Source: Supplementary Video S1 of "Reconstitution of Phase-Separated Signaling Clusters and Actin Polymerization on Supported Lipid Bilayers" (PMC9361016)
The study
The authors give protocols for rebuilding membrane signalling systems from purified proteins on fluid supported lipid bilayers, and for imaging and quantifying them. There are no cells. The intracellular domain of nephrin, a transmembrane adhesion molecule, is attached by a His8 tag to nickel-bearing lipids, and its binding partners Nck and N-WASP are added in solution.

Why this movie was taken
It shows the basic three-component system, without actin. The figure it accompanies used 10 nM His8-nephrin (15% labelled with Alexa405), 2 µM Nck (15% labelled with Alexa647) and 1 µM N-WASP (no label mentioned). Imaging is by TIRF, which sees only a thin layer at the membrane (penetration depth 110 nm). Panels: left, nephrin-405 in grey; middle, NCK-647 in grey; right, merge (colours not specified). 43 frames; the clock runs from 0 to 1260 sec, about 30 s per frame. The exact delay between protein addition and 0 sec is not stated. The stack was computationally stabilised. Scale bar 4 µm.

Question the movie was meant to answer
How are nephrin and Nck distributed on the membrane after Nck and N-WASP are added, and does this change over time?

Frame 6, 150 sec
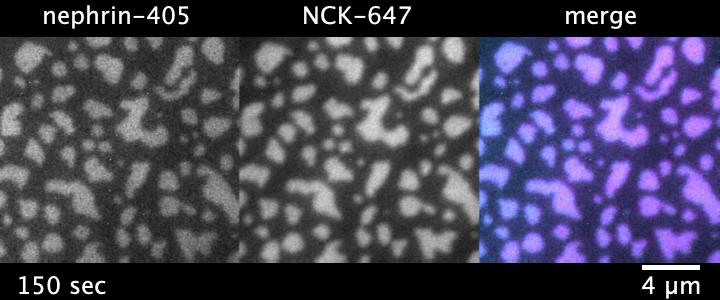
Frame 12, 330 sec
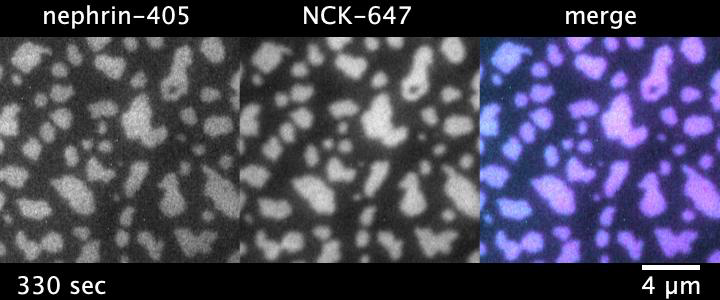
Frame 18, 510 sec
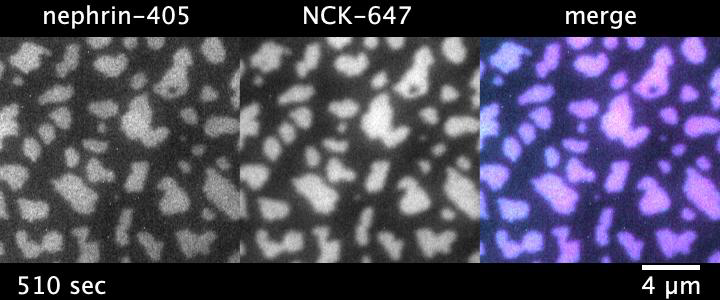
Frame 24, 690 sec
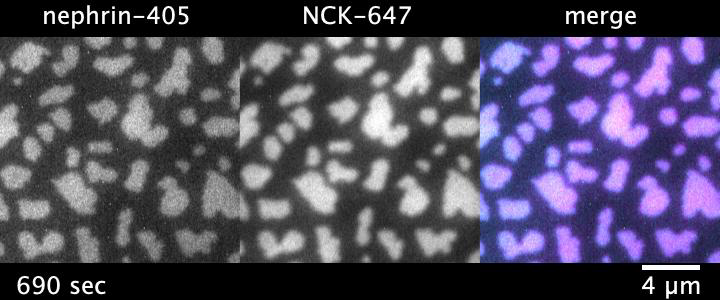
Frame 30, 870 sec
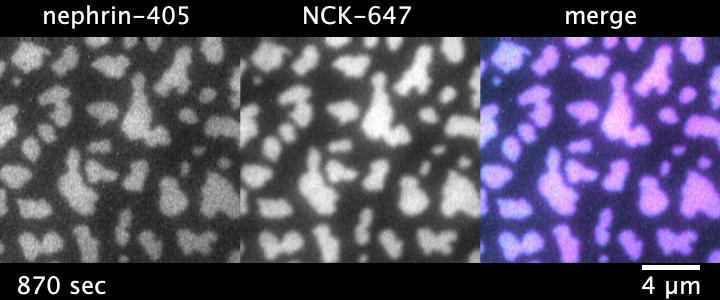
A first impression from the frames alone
Coalescence stops partway: one lobe stays distinct for about 18 minutes while the rest of the same domain remodels. The domain above the dumbbell fuses in by 150 s and the main body becomes compact within about a minute. The lower right lobe, in contact since 30-60 s, keeps its notch to 1260 s in both nephrin and Nck. A uniform fluid with one line tension and one viscosity should fill the notch first, because it is the sharpest concave feature. Fast and slow relaxation side by side in one domain suggests a local cause, such as adhesion to a bilayer defect, a stiffer or differently crosslinked patch, or a second composition. This is inference.

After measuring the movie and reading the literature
Merged protein patch stays bent for eighteen minutes
When flat patches of nephrin, Nck and N-WASP merge on an artificial membrane, the join widens within minutes but one merged patch then keeps a sharp bend to the end of the movie; shape change slows across much of the field, and whether anything local also holds this bend cannot be told.

The reader saw one patch of nephrin, Nck and N-WASP fuse and become compact while a lobe stayed distinct, and suggested a local cause such as a defect or a stiffer patch. The cause cannot be tested here: there is no FRAP of the parts, no lipid image and no repeat movie.

The shape is real. Two halves join at 30-60 s, a third patch fuses by 150 s, and the body compacts within about a minute at constant area. The notch beside the lobe is then only 3% filled between 330 and 1260 s, and both protein channels outline it.

Two details need correcting. The neck doubled from 0.63 to about 1.26 µm by 270-570 s, then stopped at about 90% of the lobe's width: what persists is a bend, not a narrow bridge. And the body stopped too: its circularity was flat from 330 to 840 s, and a neighbour that fused on top at 870 s kept its waist.

Much of the field slows with it. Boundary change over five frames falls threefold and domain displacement halves. Six of eight clean mergers by 300 s compacted clearly; the 870-s merger did not. Small and large domains round up less later.

Other results go against a simple shared slowdown. Medium domains show none, and the other late merger, at 360 s, still compacted. Large domains began less round, so had more to gain. An isolated rod kept shortening for twenty minutes. And this notch stands out: it filled least of seven in domains of stable size, while its only size match filled 72%. A second notch, in a growing domain, also did not fill, so it is 2 of 12 overall. After 570 s its edge was no more static than the average edge.

Evidence for a different material in the lobe is weak, because Nck in the body is display-saturated and the body, not the lobe, is the bright outlier. Pinning at the membrane remains possible; a faint Nck spot in the notch shows the site is not simply closed to condensate, but that spot hardly moved.

I infer that slow, decelerating relaxation of sluggish membrane condensates is most likely (60%), with added local pinning a serious rival (25%).

The source paper reports fusion over 20 minutes and shows this patch without comment on shape; its clusters at lower concentrations look rounder. Earlier work on these proteins already describes irregular clusters with low line tension that merge over minutes. This is a new case of a known kind, in one field.

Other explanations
1. Local pinning of the lobe or notch edge at a membrane site, on top of slow relaxation (about 25%). For: least filled of 7, size match 72% filled; body moved while the notch stayed at 180-240 s; Fig 1E shows such bilayers can have imperfections. Against: edge no more static than the field after 570 s; a faint Nck spot sat in the notch at 30-240 s, so the site is not simply closed to condensate, though that spot was itself nearly immobile. Untested: no lipid image.
2. Field-wide pinning or support drag instead of material ageing: a variant of the best explanation, not separable here. For: displacements of only 0.05-0.1 µm per 150 s.
3. Stiffer lobe or second composition (about 7%). For: lobe/body background-subtracted nephrin 0.75-0.80 and Nck 0.85-0.93 after 300 s. Against: Nck body is 29% saturated, illumination is uneven, and the lobe (nephrin 165) lies within other domains (132-202), so the body is the outlier. Stiffness untested.
4. Uniform 2D fluid with constant line tension and viscosity, slow only because of size and shape (about 5%). For: no slowdown in the middle size class. Against: plateau at 330-840 s and the 870-s waist. Not modelled.
5. Two unfused domains blurred together (about 3%). Against: nephrin in the neck (186) lies between lobe (165) and body (198) and the neck is over 1.2 µm wide. A sub-resolution boundary is not excluded.

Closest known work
Nearest: PMC4238058 (opened, text passages only). Same three proteins on a bilayer: irregular clusters read as low line tension, fluctuating edges, coalescence over minutes, FRAP recovery in tens to hundreds of seconds. Left as new: per-merger shape relaxation and its possible slowdown, which I did not find there.
PMC6624021 (opened): LAT condensates on bilayers without actin diffuse at only 3-8 x 10^-5 µm²/s; near-immobility known, other receptor, no notch tracking found.
PMC8811844 (opened): arrested coalescence of kinetically trapped FUS droplets; 3D, cold-induced.
PMC7360371, PMC11788481 (abstracts only): simulations in which exhausted valences or slow sticker exchange arrest coalescence.
PMC8791637 (opened): integrin condensates; nothing relevant found.

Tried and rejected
First neck measure (distance-transform bottleneck) let search windows merge; replaced by shortest chords. First notch count mixed in neighbour and edge bays; replaced. First merger list repeated contacts flickering at threshold; replaced by 10 mergers with stable area. The frame-to-frame boundary measure is largely noise late (0.58 px at lag 1, 0.72 at lag 5); longer lags used. Lobe/body brightness rejected for composition (saturation, uneven light). Pixels-never-covered test uninformative. Notch-spot peaks after 240 s lie at the search-box edge and were ignored. My earlier verdict that the lobe is an ordinary member was too strong and is withdrawn.

